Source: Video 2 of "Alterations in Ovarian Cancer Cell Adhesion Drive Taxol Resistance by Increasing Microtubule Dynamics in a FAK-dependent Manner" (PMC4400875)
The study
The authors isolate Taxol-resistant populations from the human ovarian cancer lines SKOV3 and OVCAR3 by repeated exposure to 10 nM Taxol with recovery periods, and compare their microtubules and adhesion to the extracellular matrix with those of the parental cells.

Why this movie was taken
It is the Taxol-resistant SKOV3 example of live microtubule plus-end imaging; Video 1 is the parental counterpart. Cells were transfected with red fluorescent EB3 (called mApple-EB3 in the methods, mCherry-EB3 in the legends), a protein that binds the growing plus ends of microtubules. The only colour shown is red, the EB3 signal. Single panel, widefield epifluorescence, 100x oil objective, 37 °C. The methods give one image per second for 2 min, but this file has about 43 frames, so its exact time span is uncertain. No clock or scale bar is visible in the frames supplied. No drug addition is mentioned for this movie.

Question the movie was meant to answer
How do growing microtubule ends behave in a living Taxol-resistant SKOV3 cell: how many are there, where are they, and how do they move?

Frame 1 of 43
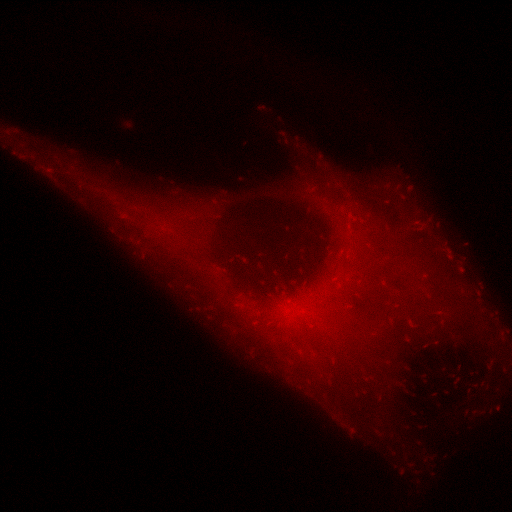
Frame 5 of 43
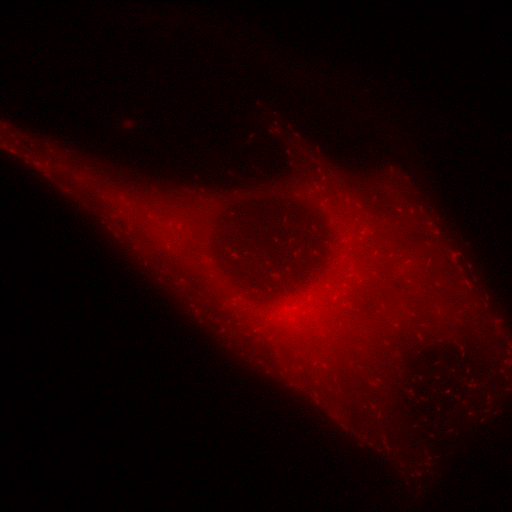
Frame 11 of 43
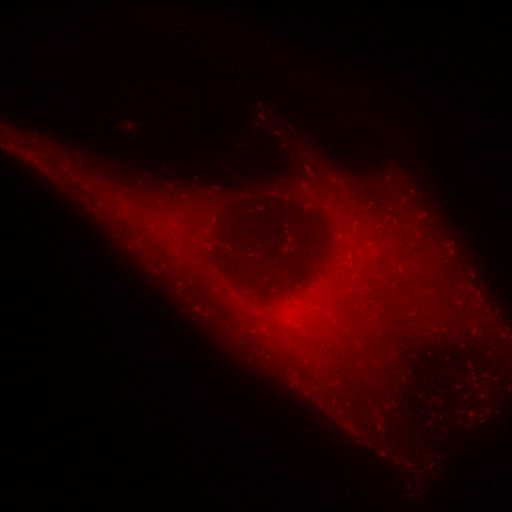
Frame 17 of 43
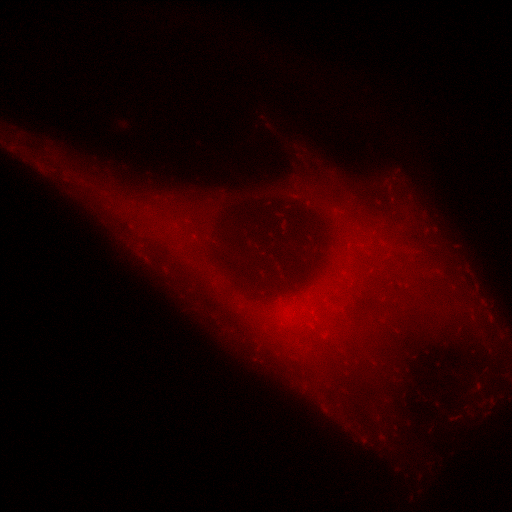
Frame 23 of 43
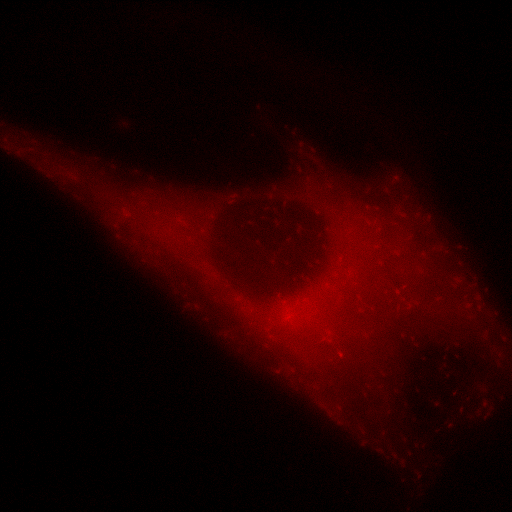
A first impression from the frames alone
Growing microtubule ends reuse one thin hidden path in both directions outside the bright cell outline. Seen: EB3 comets move through space with almost no cytoplasmic haze. My earlier tracking has them running toward the protrusion's tip (about frames 1-11 and 32-37) and away from it (about 25-30), with two ends leaving nearly the same place in opposite directions around frames 32-35. Established: an EB3 comet marks a growing plus end, so opposite directions on one path mean antiparallel microtubules. Those within the small protrusion all grow tipward. Inference: an unseen thin sheet or strand holds a mixed-polarity track, perhaps with local nucleation or rescue. A very faint glow above the cell leaves another option: the ends may belong to a dim neighbour or a cell-cell bridge.

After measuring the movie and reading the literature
Microtubule ends grow both ways along one track
In a nearly dark fringe beside one drug-resistant cancer cell, growing microtubule ends move in both directions along one short curved track, which most likely means that oppositely oriented microtubules overlap there.

What could not be tested comes first. The movie has one label, so membrane, tubulin lattice and minus ends are unseen, and the test of whether opposite ends start together came out against that idea.

The first reader's observation holds. In the dark space beside the small protrusion, EB3 comets run along one short curved track in both directions: four tipward and three away, in one place, in one cell. They are well above background and the cell is nearly still. The track is exact only in part; the first away comet ends several pixels below the later two.

How the pairs begin matters. In frames 32-34 one spot becomes two that separate. In frames 2-5 two spots are already apart, merge, and separate again, so these ends most likely pass each other. The pair at frames 23-25 appears a few pixels apart. A common starting site is therefore clear in only one of three pairs. Timing does not help: p is 0.11 with starts picked by eye, and 0.3-0.6 by other definitions.

A comet marks a growing plus end (established). Ends that pass each other on one line imply at least two microtubules of opposite orientation, and similar speeds both ways agree. That is the best explanation, about 70%, and it is an inference about one track.

A faint thread lies between the ends and is not detected beyond the away end. The same measure finds the thread behind a brighter single comet but not on a second, dimmer control, and it cannot read the tip side. The track may be detached from the main array, but this is unproven (about 35%).

The host is probably a thin fringe of the bright cell: void comets match the protrusion's brightness, while the faint glow elsewhere holds almost only fixed specks.

Nothing here generalises. Opposite-direction sharing and diverging pairs across the cell are near their controls in this movie and in the one parental movie, and nothing ties the track to Taxol resistance.

The paper plots growth rate and density of growing ends (Fig. 2B-C) and growth rate after FAK inhibition (Fig. 5E); the supplement adds only one-line video legends. Direction and local origin are not reported. The nearest paper opened describes peripheral growth foci in 3T3 fibroblasts, with few inward-growing ends. What remains is a clear but single example of opposite growth on an isolated track.

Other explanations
1. Chance crossing or overlap of ordinary microtubules from the cell body and the protrusion, with no special unit: about 20% as separate filaments, and also compatible with the best explanation. For: the frame-2 passing pair, two away courses, whole-cell rates at control. Against: no thread toward the cell body beyond the away end.
2. One fragment growing at both ends: about 4%. For: the thread lies between the ends and frames 32-34 begin as one spot. Against: similar speeds both ways, and passing ends in frames 2-5.
3. Dim neighbour or cell-cell bridge: about 4%. For: a real faint glow (6-12 vs 1.7 at lower left). Against: comet brightness equals the bright cell's; the glow elsewhere has 0-2 peaks per frame, mostly fixed specks.
4. Noise, drift or duplicate frames: about 2%. Against: multi-frame tracks, drift ≤0.65 px at the checked frames.

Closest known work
PMC6698575 (opened at passages), EB3-RFP in 3T3 fibroblasts. Same: growth starting away from the centrosome near the cell margin, in 1-3 peripheral foci per cell; a few inward-growing ends (8 of 1148 near the margin). Differs: foci are areas with many starts, not a single line used in both directions. Left as new: one clear view of opposite growth on an isolated track in an SKOV3-T cell, nothing more general.
Abstracts only: PMC9239687 (CAMSAP2 as nucleator), PMC3260198 (rescue at GTP-analogue islands in vitro), PMC7063570 (antiparallel arrays in dendrites).

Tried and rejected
Shared start for every pair: rejected for frames 1-5 by two-spot fits. Timing coincidence of starts: p = 0.11 with starts by eye but 0.3-0.6 with tracker-defined starts or a wider window; dropped as evidence. Excess of diverging pairs or antiparallel sharing in the whole cell: none. Dim-neighbour origin: disfavoured. The second void path: outward comets only. Thread absent in frame 31: too noisy (1.9 in one frame, other segments -0.6 to 3.1). Thread beyond the tip end: unreadable beside the protrusion.

